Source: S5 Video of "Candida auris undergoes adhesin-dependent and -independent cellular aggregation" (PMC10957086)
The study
The authors grow strains of C. auris, a fungal pathogen of humans, under different conditions, compare single cells with clumps of cells, and test what this means for gene expression, virulence and encounters with immune cells.

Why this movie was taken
It is one of a set of live co-cultures of yeast with macrophages derived from the human monocyte line THP-1 (differentiated with PMA). Here the yeast is the wild-type clade III strain UACa20, grown in the rich medium SabDex; this movie is about single yeast cells rather than clumps. Yeast was washed in water and added at MOI 1:3 in CO2-independent medium. Image: differential interference contrast (grey) overlaid with a red channel for propidium iodide, which marks dead macrophages and yeast. One panel, spinning disk confocal microscope. Stated timing: one image every 3 min for 2 h; no clock is printed, and the file has more distinct frames (about 51) than this predicts, so exact frame times are unsure. Scale bar 15 µm. No cells are labelled.

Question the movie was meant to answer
How do macrophages and single yeast cells grown in SabDex interact, if at all, over the recording?

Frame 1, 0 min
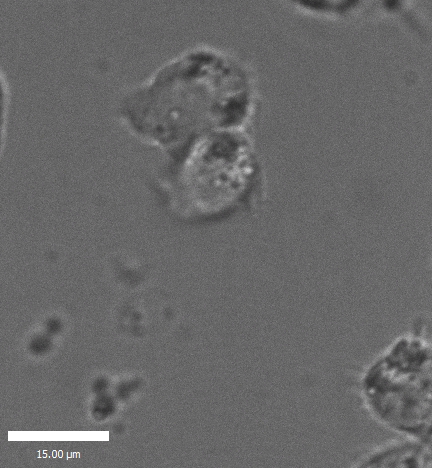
The system pairs a phagocyte with its potential prey: THP-1 macrophages, which PMA has made adherent and phagocytic, and wild-type *C. auris* yeast grown in SabDex. In other work, macrophages recognise fungal wall sugars through receptors such as Dectin-1, the main non-opsonic route for taking up *C. albicans* (PMC2583056), and mannan-binding C-type lectins, then drive an actin-rich cup around the yeast and seal it into a phagosome that acidifies. Human neutrophils engulf *C. auris* poorly, and stripping its outer mannan exposes the β-glucan beneath and improves uptake (PMC8265655); whether that shield also slows these macrophages is open. The experiment asks whether the macrophages find, touch and engulf single yeast cells, and whether either partner dies, since propidium iodide enters only cells whose membrane has failed.

At the start, the partners are apart. Two macrophages press against each other, one spread broadly and its neighbour rounder and full of granules and vacuoles; another, near the edge of the field, bears fine surface projections. Yeast about 3 µm across lie some 25–30 µm from the pair as a doublet, probably mother and bud, and a group of three or four. Fainter bodies nearer the pair may be yeast out of focus. No clear contact or engulfment is visible, though dark inclusions in the macrophages could be vacuoles or earlier meals. No cell shows propidium iodide, so membranes appear intact.

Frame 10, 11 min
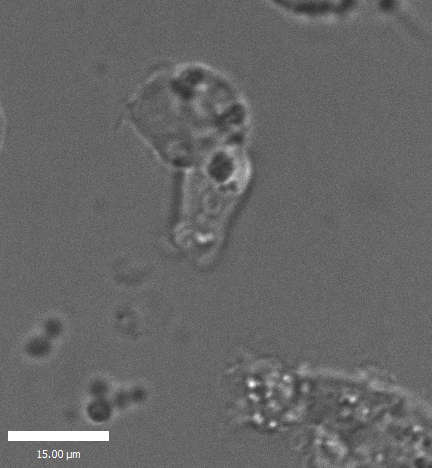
The macrophages are crawling and probing their surroundings while the yeast stay where they settled. The cell that was at the edge of the field has advanced steadily, its front moving about 20 µm (nearly 2 µm/min) to within roughly 12 µm of the yeast group. Its granule-rich front bristles with fine projections, as expected if actin polymerisation pushes the membrane forward and new adhesions grip the glass. This path would fit attraction to the yeast, but random migration could also produce it.

In the pair, the upper macrophage pulls in its pointed protrusion within minutes and then puts out fine processes. Its partner extends, rounds up again, then abruptly stretches about 7 µm away from it, probably by cycles of protrusion and actomyosin contraction. A dark, bright-rimmed inclusion about 4 µm wide in this cell is yeast-sized, but could be a vacuole; no uptake was seen. No propidium iodide signal appears, so these movements belong to macrophages with intact membranes.

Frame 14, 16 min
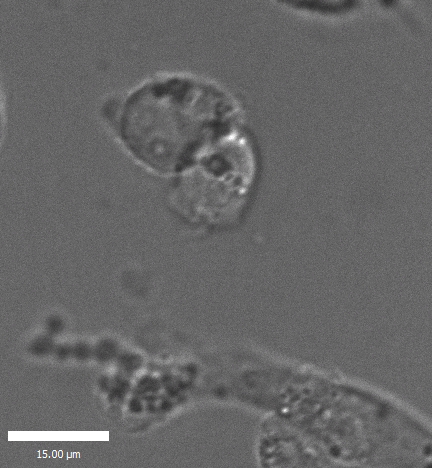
The migrating macrophage has reached the yeast group and is now handling it. Its granule-rich front first sends a thin process toward the yeast, then advances about 19 µm in roughly 5 min, around twice its earlier speed, trailing a long, smoother neck back to the cell body. The straight, faster approach strengthens the case for attraction to yeast products, although a chance encounter remains possible.

Contact rearranges the prey: the group seems to have been swung and pushed into a chain whose smaller cells now face the undisturbed doublet and whose other end meets the macrophage. Receptor binding coupled to actin probably supplies the grip, but simple pushing could do the same. The dark bodies crowding the front look like its own granules and vacuoles, so engulfment is not established.

In the pair, the lower macrophage retracts its 11-min extension by about 5 µm and rounds up against its neighbour, showing that stretch was transient. No propidium iodide signal appears, so contact has not visibly killed either partner.

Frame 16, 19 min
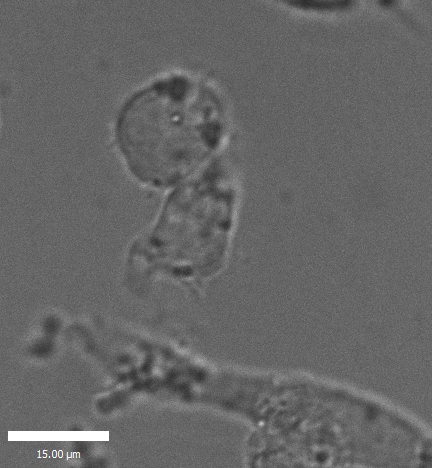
The migrating macrophage is still handling its prey and has broken up the chain it touched, which has vanished from the space ahead while the doublet just beyond stays in place. A two-part, yeast-like body about 5 µm long now sticks out from the far flank of its front, so at least part of the chain is probably held at the surface, not swallowed. The front has broadened into a thin, fan-like sheet with a curved process reaching almost to the doublet, and the dark bodies within have been rearranged. Some may be newly captured yeast, which would fit actin-driven membrane closing around them, but they could equally be the cell's own granules. A separate cluster of yeast-like bodies appears at the same time near the field's edge, so part of the chain could instead have been swept away, or new yeast may have drifted in. No sealed phagosome can be made out.

In the pair, the upper macrophage rounds up to about 16 µm across and loses its pointed process, while its partner extends 8–10 µm toward the yeast-handling cell, with a ruffled, finely spiked front. Its yeast-sized inclusion is no longer recognisable, so its identity remains unresolved. No propidium iodide signal appears, so membranes seem intact during this handling.

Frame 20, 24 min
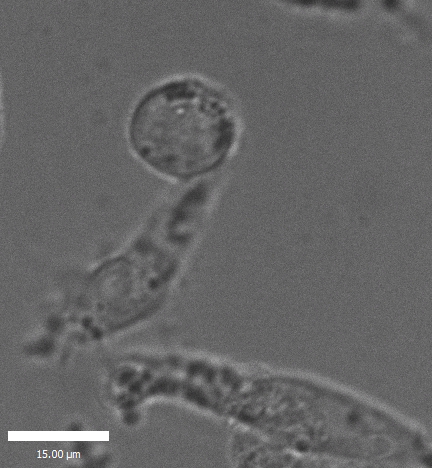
The second macrophage has now joined the hunt. The lower cell of the pair drives its front about 13 µm in 5 min, first straight toward the yeast-handling cell, then along its edge to the yeast doublet, which it meets with fine processes. Its body thins behind into a tail that still reaches its rounded partner, as expected when the front pulls before rear adhesions let go. The doublet stays put and is not visibly engulfed. The turn would fit attraction to yeast, though contact with the other macrophage may also have steered it.

The first macrophage withdraws its tip several micrometres from the doublet and curls toward the two-part body. That body has come free of its flank midway through, lying clearly outside with a narrow gap, so its earlier hold was loose. The body now merges with the front's dark bodies, making capture plausible, but a round one still protrudes and no sealed phagosome is resolved. No propidium iodide signal appears.

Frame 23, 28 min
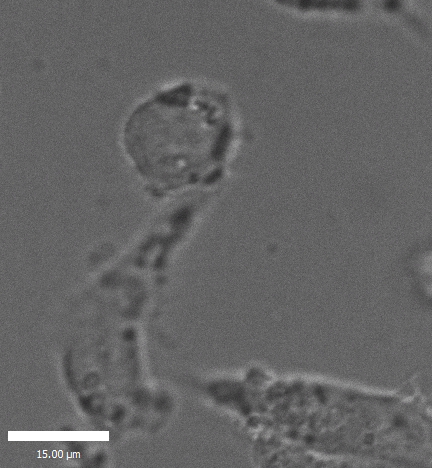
The yeast appear to be changing hands: the first macrophage lets go while the second gathers. The first pulls its front back about 12 µm in 4 min, tapering to a thin tip and leaving a two-part yeast-sized body exposed in the gap. This corrects the 24-min suggestion of capture, at least for this body, which was probably held at the surface rather than sealed inside. Weak adhesion or actomyosin retraction could explain the release.

The second macrophage first broadens over the original doublet's site, and the doublet is no longer seen outside. It then swings its front about 10 µm toward the released body and meets or overlaps it. Round, yeast-sized bodies now lie within this front, so uptake of the doublet is plausible, but they could be vacuoles or yeast above or below the cell.

The partner remains round, its lower edge roughening slightly. Without propidium iodide signal, no death is evident.

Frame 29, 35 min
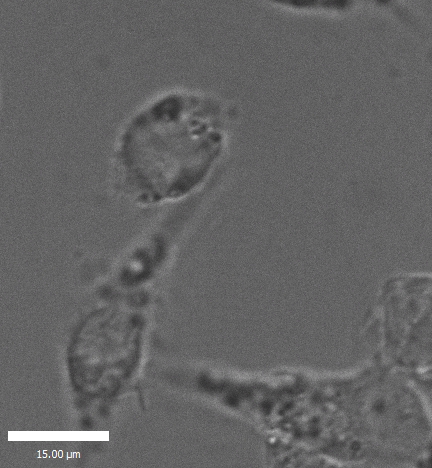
The second macrophage has probably cleared the gap of yeast, and it now gathers itself together. The released two-part body is gone from outside the cells by 30 min, as this macrophage's front pushes past its position and on over the yeast cluster that had lain near the field's edge since 19 min. When the front draws back, that cluster is gone too, apart from two small dark bodies just ahead of the cell. Uptake would fit, but so would displacement or yeast lying under the cell. The macrophage then draws its mass into a compact oval about 11 × 14 µm, while dark inclusions in its tail shift roughly 5 µm toward the body. Actomyosin contraction probably shortens the cell by withdrawing its front, because the tail still holds beside the rounded partner. Rounded inclusions remain visible, but none is clearly a phagosome holding yeast.

The first macrophage keeps its tapered tip and a faint process toward the second, making no new grab. Instead, a newcomer, round at 33 min, flattens its outline and spreads. Its edge and the first macrophage's meet by 35 min, with fine projections nearby, probably cell–cell contact rather than prey capture.

No propidium iodide signal appears, so membranes seem intact after this handling.

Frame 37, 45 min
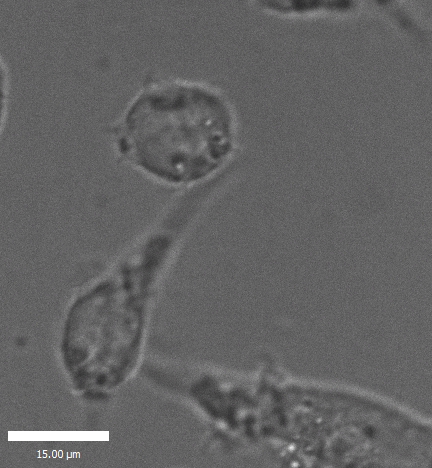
The hunt has paused: the second macrophage holds its ground, withdraws its front and has probably finished handling the yeast it reached. Its body shifts only about 3 µm in 10 min, while a dark, elongated body ahead of it is drawn in by 4–5 µm until it lies against the front. This body is about as long as a yeast but much thinner, so it could be an organelle in a retracting process or yeast at the surface. A rounded profile about 4 µm wide persists near the front from 39 min, making it a candidate yeast phagosome, though a vacuole would look similar. The tail's inclusions spread into a strand, but the tail remains anchored beside the rounded partner.

The newcomer rounds up, slides along the first macrophage and leaves view, showing that their contact was transient. The first macrophage's thin process now appears to touch the second's flank. Without propidium iodide signal, neither handling nor possible uptake has visibly cost a membrane.

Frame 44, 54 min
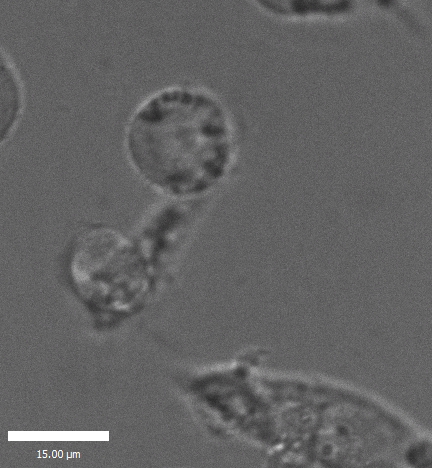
The second macrophage reverses, giving up the ground where it had handled yeast. Its front retreats about 10 µm in 9 min and its body is drawn toward the rounded partner, probably because front adhesions release while the tail still holds and actomyosin contracts along it. The surface roughens by 51 min, then the body rounds and blurs by 54 min, as if lifting off the glass; the same cell looked similarly bright and rounded in the first minutes. The dark body at its front travels with it, so it is attached, as a ruffle or bound yeast. The candidate phagosome can no longer be followed, leaving uptake unproven.

The first macrophage loses contact as its tip draws back, leaving a faint thread, probably a retraction fibre, while its upper edge ruffles. The partner loses its side processes and becomes nearly spherical, with granules at its rim. Without propidium iodide signal, this rounding looks like detachment or contraction rather than lytic death. No new yeast capture is visible.

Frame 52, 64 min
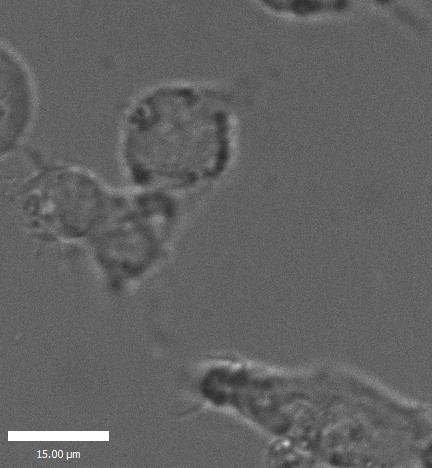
The second macrophage's rounded body keeps crawling back past the partner's flank, while its old front stays behind as an anchored sheet. The body shifts 8–9 µm in the first 5 min, then a few micrometres more, with fine processes at its leading edge. The triangular sheet left behind keeps the pointed front and the dark tail inclusions. The body follows on without a break from its 54-min position, and no other cell enters the area. One macrophage that remains tethered by old adhesions while its body moves away is therefore the simplest reading, though a separate cell hidden on top is not excluded.

The partner gives up its near-spherical shape by 59 min, extending a faint process away from the group and becoming angular as its rim granules regroup. That renewed spreading argues that its rounding was reversible contraction, not dying.

The first macrophage resorbs its ruffle and draws back a few micrometres, packing dark bodies into a blunt, finely spiked tip. Any could be yeast or vacuoles. No free yeast is recognisable and no propidium iodide signal appears, so uptake remains unproven and membranes seem intact.

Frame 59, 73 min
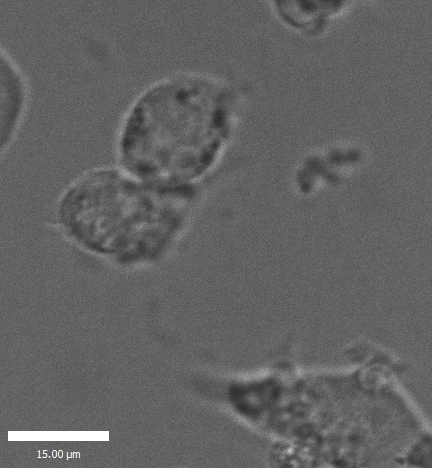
The second macrophage's body reverses direction and pulls back over its own anchored sheet, while fresh prey arrives out of reach. By 67 min the body stretches away to touch a round cell at the edge of the field, then retracts about 9 µm by 73 min, with spikes and ruffles on its trailing side, probably as distal adhesions release and actomyosin contracts. At 72 min a sharp border divides body from sheet, as expected where a thick, rounded body stands above a thin lamella, although a separate cell would look alike; overlap then hides that border again.

A branched chain about 10 µm long, built of yeast-sized bodies, appears beside the partner within one imaging interval at 72–73 min. Yeast cannot crawl and growth is far too slow, so it probably settled or drifted in; a round body arriving at the field's edge in the same interval fits moving fluid. No macrophage touches it yet.

The first macrophage draws its dark-packed tip back about 4 µm and raises ruffles along its upper edge, possibly sampling fluid. The partner becomes oval as its rim granules shift. No propidium iodide signal appears, so membranes seem intact.

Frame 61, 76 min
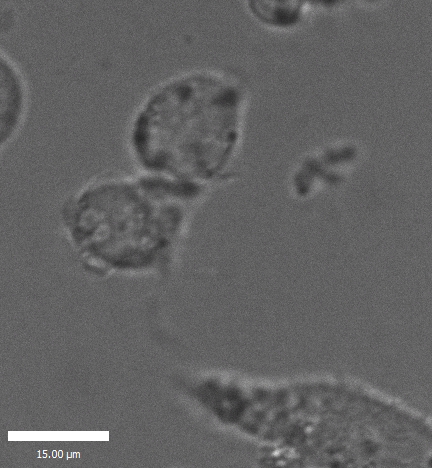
The first macrophage re-extends toward the second, so its long withdrawal was not permanent. Its dark-packed tip advances about 5 µm in 3 min and tapers again, along the line of the faint thread still running toward the second cell. The ruffles on its upper edge are gone, leaving a smooth margin, probably as actin assembly shifts to the tip. The dark bodies travel with the tip as a cluster, so they are inside or firmly attached, but could still be vacuoles or yeast.

The newly arrived yeast chain stays put, with its branches sharper, as expected of yeast that has settled. The partner's edge shifts roughly 2 µm nearer, and it puts out a short, fine process on that side, leaving a gap of about 7–8 µm. This could be early sensing or ordinary probing.

The second macrophage's body rounds up and raises a small ruffle or bleb at its outer edge. The border between this thick body and the thin sheet beside it reappears as it rounds. No propidium iodide signal appears, so no membrane failure is evident.

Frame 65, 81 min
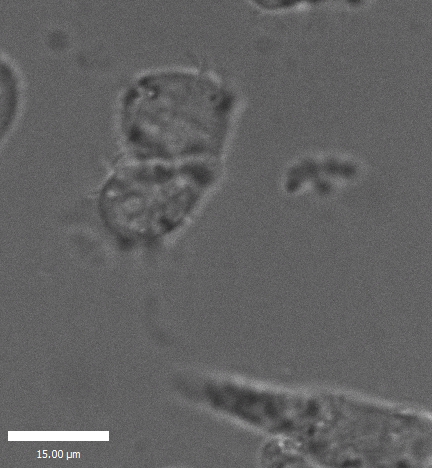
The clustered macrophages draw together instead of pursuing the settled yeast. The second macrophage's body has lost its outer ruffle by 78 min and moves inward, its outer edge shifting about 5 µm, until its border with its own sheet again disappears. It now meets the partner along a broad, nearly straight contact, where earlier the two met at a narrow junction. Adhesion and cortical contraction probably flatten this interface; overlap makes fusion impossible to judge, but nothing requires it.

The partner becomes boxy and raises fine spikes on the side away from the others. It no longer shows the process it had put out toward the yeast, weakening the 76-min idea of early sensing. The yeast chain swivels between 78 and 81 min with no macrophage visibly touching it, so it is probably only loosely attached and moved by fluid.

The first macrophage's tip hardly advances but slims, while its dark bodies spread backward into a strand, leaving a clearer leading margin. No uptake or propidium iodide signal is evident.

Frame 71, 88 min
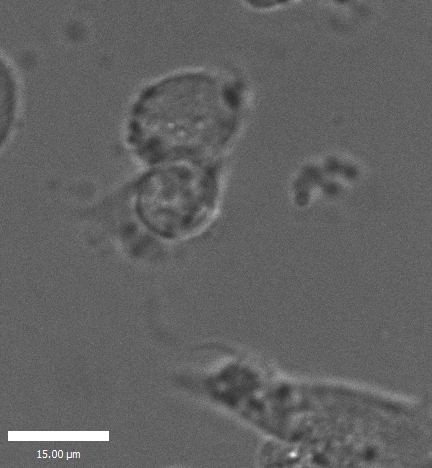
The clustered macrophages loosen again, and the second macrophage gathers its body into a compact, rounded form. The broad contact with the partner narrows by 83 min as both cells round up, so the 81-min flattening was temporary and did not lead to fusion. By 88 min the body is about 12 µm across with a nearly complete outline, its trailing edge drawn in 5–6 µm. This exposes a thin sheet and dark bodies on the side away from the yeast, probably lamella that the rounding cell left behind, though another cell lying underneath is not excluded.

A ruffle on this cell's yeast-facing flank at 86 min is gone by 88, so it looks like brief probing. The yeast chain swings upright and back about one end, untouched, as expected if it is loosely tethered and moved by fluid.

The first macrophage raises a curved ruffle at its tip by 88 min, while its dark bodies regroup into a cluster. Their identity remains unresolved. No uptake or propidium iodide signal is evident.

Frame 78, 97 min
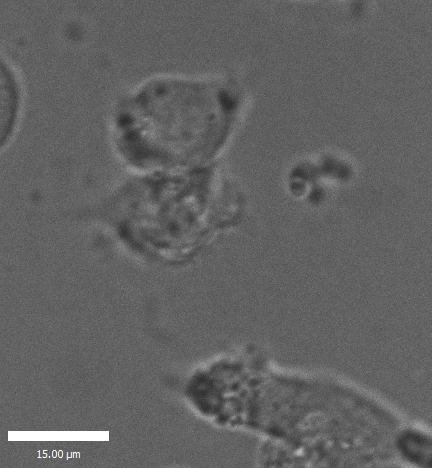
The second macrophage turns active again and pushes its surface toward the settled yeast without reaching them. Fine spikes and ruffles roughen its yeast-facing flank at 91–93 min, smooth out by 96, then give way to a thin lobe reaching about 3–4 µm outward at 97. Bursts of actin assembly probably drive this. About 6–7 µm still separates it from the chain, so it could be sensing yeast or simply ruffling. The border between its rounded body and its rear sheet blurs as the sheet and the dark bodies within it draw inward.

The first macrophage blunts its tip and packs it with small granules or vesicles. From its upper edge it throws up a process about 8 µm long at 96 min, largely withdrawn by 97. A bright-rimmed oval body about 5 µm long is now clearer at its far side, possibly yeast or a vacuole.

The partner spreads from rounded to angular. The yeast chain tilts in place, its end cell showing a sharper rim. Neither uptake nor propidium iodide signal is evident.

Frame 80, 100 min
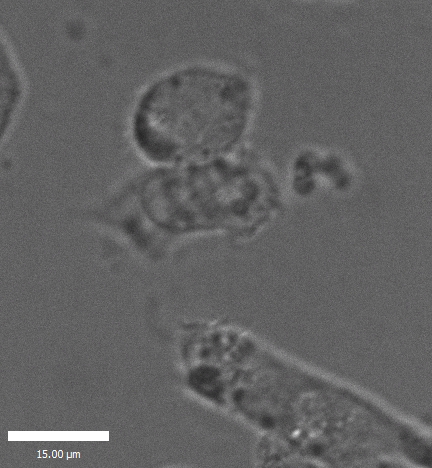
The second macrophage now commits its whole body toward the settled yeast, rather than just a lobe. Its spiked, ruffled front advances about 5 µm in 3 min and narrows the gap to the chain from 6–7 to about 2 µm, while the body stretches to roughly 20 µm long. Actin assembly at the front probably drives this, with granules and vacuoles carried forward. The approach strengthens the case for sensing yeast, but random ruffling remains possible. The chain only tilts slightly, and no contact is visible.

As the body moves off, its rear is uncovered as a thin, pointed sheet with dark inclusions, probably still held by old adhesions. A faint rounded border still crosses between them, so another cell beneath cannot be ruled out.

The partner rounds up again and shifts 2–3 µm the same way, its dark granules gathered into a crescent at the rear.

The first macrophage broadens its tip by about 5 µm, with small vesicles behind the ruffled edge, possibly macropinosomes, and a dark body about 5 µm wide that could be yeast or a vacuole. No uptake or propidium iodide signal is evident.

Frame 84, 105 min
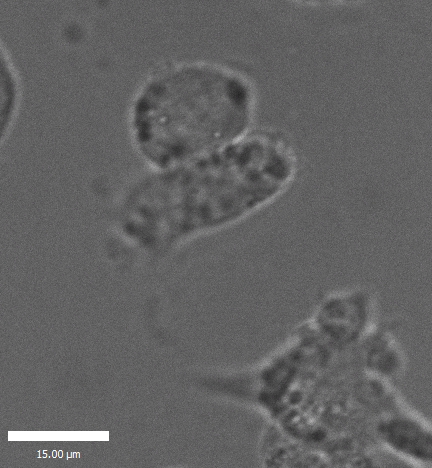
The second macrophage catches the settled yeast and has probably engulfed them, the strongest case for phagocytosis so far. By 102 min its front grips the chain: two yeast still protrude, while a ring-edged, yeast-sized body lies within the front. The chain's outer end is pulled about 6 µm toward the macrophage and swung sideways, so the cell reels in prey as well as advancing over it. By 105 min no yeast remains outside, and the spiked front has become a smooth, rounded end packed with dark bodies, including a ring-edged one. Receptor-driven actin probably closed membrane around the yeast within about 5 min of the first approach, although yeast lying above or below the cell remain possible. The gripping front and the rear sheet now share one smooth, tapering outline, as expected of a single stretched cell.

The first macrophage abandons its old front, retracting about 11 µm and leaving a tapered, still-anchored process. It repolarises sideways, first with a ruffled sheet, then with compact lobes whose contents could be vacuoles or yeast.

The partner's granule crescent breaks into clusters. No propidium iodide signal appears, so capture has not visibly killed either side.

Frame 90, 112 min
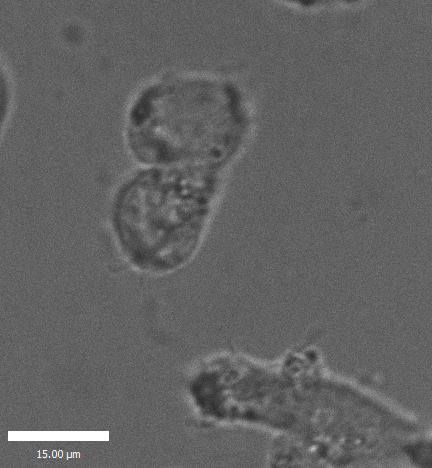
The second macrophage pulls back with its presumed meal. Its rounded front sprouts fine spikes by 107 min, then retracts about 12 µm by 112, leaving a compact oval against the partner, probably by actomyosin contraction after front adhesions release. No yeast is exposed on the vacated glass, which argues against prey merely lying under the cell and strengthens the case for uptake or firm attachment. A sealed phagosome is still not resolved, and two faint bodies farther off are unidentified. The rear sheet is taken up as the cell rounds, so that one outline encloses both, which favours a single macrophage over two stacked cells.

The first macrophage's sideways turn was temporary. Its lobes merge into a spiked, ruffled sheet at 107 min, then collapse to a granular knob, whose small bodies fit folds or vesicles better than yeast. Meanwhile its dark-packed front readvances about 10 µm, mostly after 110 min, along the anchored process, correcting the 105-min "abandoned" front.

No propidium iodide signal appears.

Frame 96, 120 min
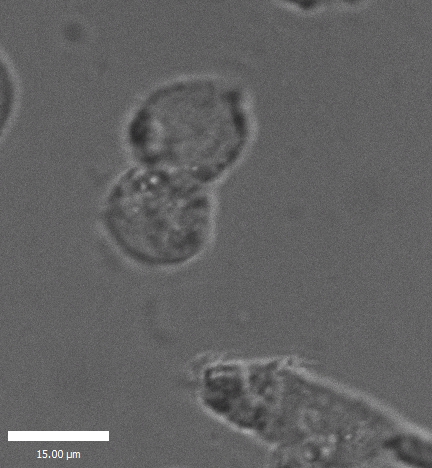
The macrophages end the recording still ruffling and changing shape, but with no new prey capture visible. The second macrophage, which presumably ate the yeast chain, pushes out a pointed, ruffled end by 117 min, then withdraws it by 120. It finishes as a rounded body about 16 µm across, with small bright-rimmed vesicles gathered beside the partner. These look too small for whole yeast, and no sealed phagosome is resolved. No yeast is released, which fits lasting uptake, but lasting surface attachment would look similar. A single outline, with no sheet left outside it, continues to favour one cell here. The partner lengthens at 117 min and rounds again, leaving a narrower junction.

The first macrophage loses its side knob by 115 min, supporting a membrane fold over yeast. Its front hardly moves, yet raises a curved ruffle, then spikes, then flattened folds, probably as actin assembles and collapses without firm new adhesions.

Propidium iodide signal remains absent, so two hours of contact and probable uptake produced no visible membrane failure here.

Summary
THP-1 macrophages crawl, probe and grip yeast, probably by coupling actin-driven protrusion to receptors for fungal wall sugars; the yeast cannot crawl. At 0 min, a *C. auris* doublet and a small group lay 25–30 µm from a macrophage pair. One macrophage sped up toward the group and had swung it into a chain by 16 min. A second, from the pair, reached the doublet at 24 min. At 28 min the first macrophage let go of a two-part body; the second's front covered it by 30 min, and a further cluster near the field's edge by 35. The macrophages then retracted, touched and separated without visible capture. Another chain settled at 72–73 min and was still untouched at 97 min. The macrophage that advanced on it at 100 min, gripped it at 102 and had covered it by 105 is most simply the same second cell, whose body had rounded and shifted about on an anchored sheet. Its front withdrew about 12 µm by 112 min, leaving no yeast behind. Propidium iodide signal never appeared, though it does in companion movies, so no membrane failure was visible. Times are nominal: 51 distinct images at the stated 3 min would last nearer 150 min.

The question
The movie answers this partly. Macrophages clearly interact with SabDex-grown yeast: they approach, touch, displace and probably engulf them. The best evidence is the second chain, free at 97 min, gripped at 102, gone from outside at 105 and not left behind at 112 or 120. The first encounters (16–35 min) show handling and release by one macrophage, then disappearance under another, with uptake plausible but unproven. No sealed phagosome was resolved, so surface attachment remains possible. Neither partner shows propidium iodide signal, but killing inside a phagosome or later death could be missed. The prey were doublets and small groups, perhaps mothers with buds, rather than strictly isolated cells. In the companion SabDex aggregate movie, yeast clumps instead remain piled around macrophages to the end, but a few cells per movie cannot give an uptake rate.

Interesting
1. Yeast stayed about 7–11 µm from macrophages for roughly 25 min, yet vanished within about 5 min once approached. Recognition may need contact or a very short-range cue, with finding prey as the slow step. In other work, macrophages moved faster beside *C. albicans* and *C. glabrata* but not more directionally (PMC9589029), so attraction here is not established. Confidence is moderate for the timing, low for the cause. Tracking many approaches to live yeast, mannan-deficient mutants and inert beads would test it.

2. The first macrophage moved prey but let go of a two-part body by 28 min. Mannan masking, shown to limit neutrophil uptake (PMC8265655), or weak adhesion could make early grip reversible. I am fairly sure of the release, unsure why. Staining exposed β-glucan, blocking Dectin-1 and using an outside-only yeast dye would distinguish release from failed closure.

3. One macrophage probably made both main encounters. Its rounded body moved off an anchored sheet after 54 min, which can look like two cells, but no cell arrived, the outline's area did not jump, and body and sheet merged again while it took the chain. If so, earlier handling of yeast did not stop it feeding again. Confidence is moderate. Membrane and nuclear dyes with z-stacks would confirm the cell count and show which cell holds the yeast.

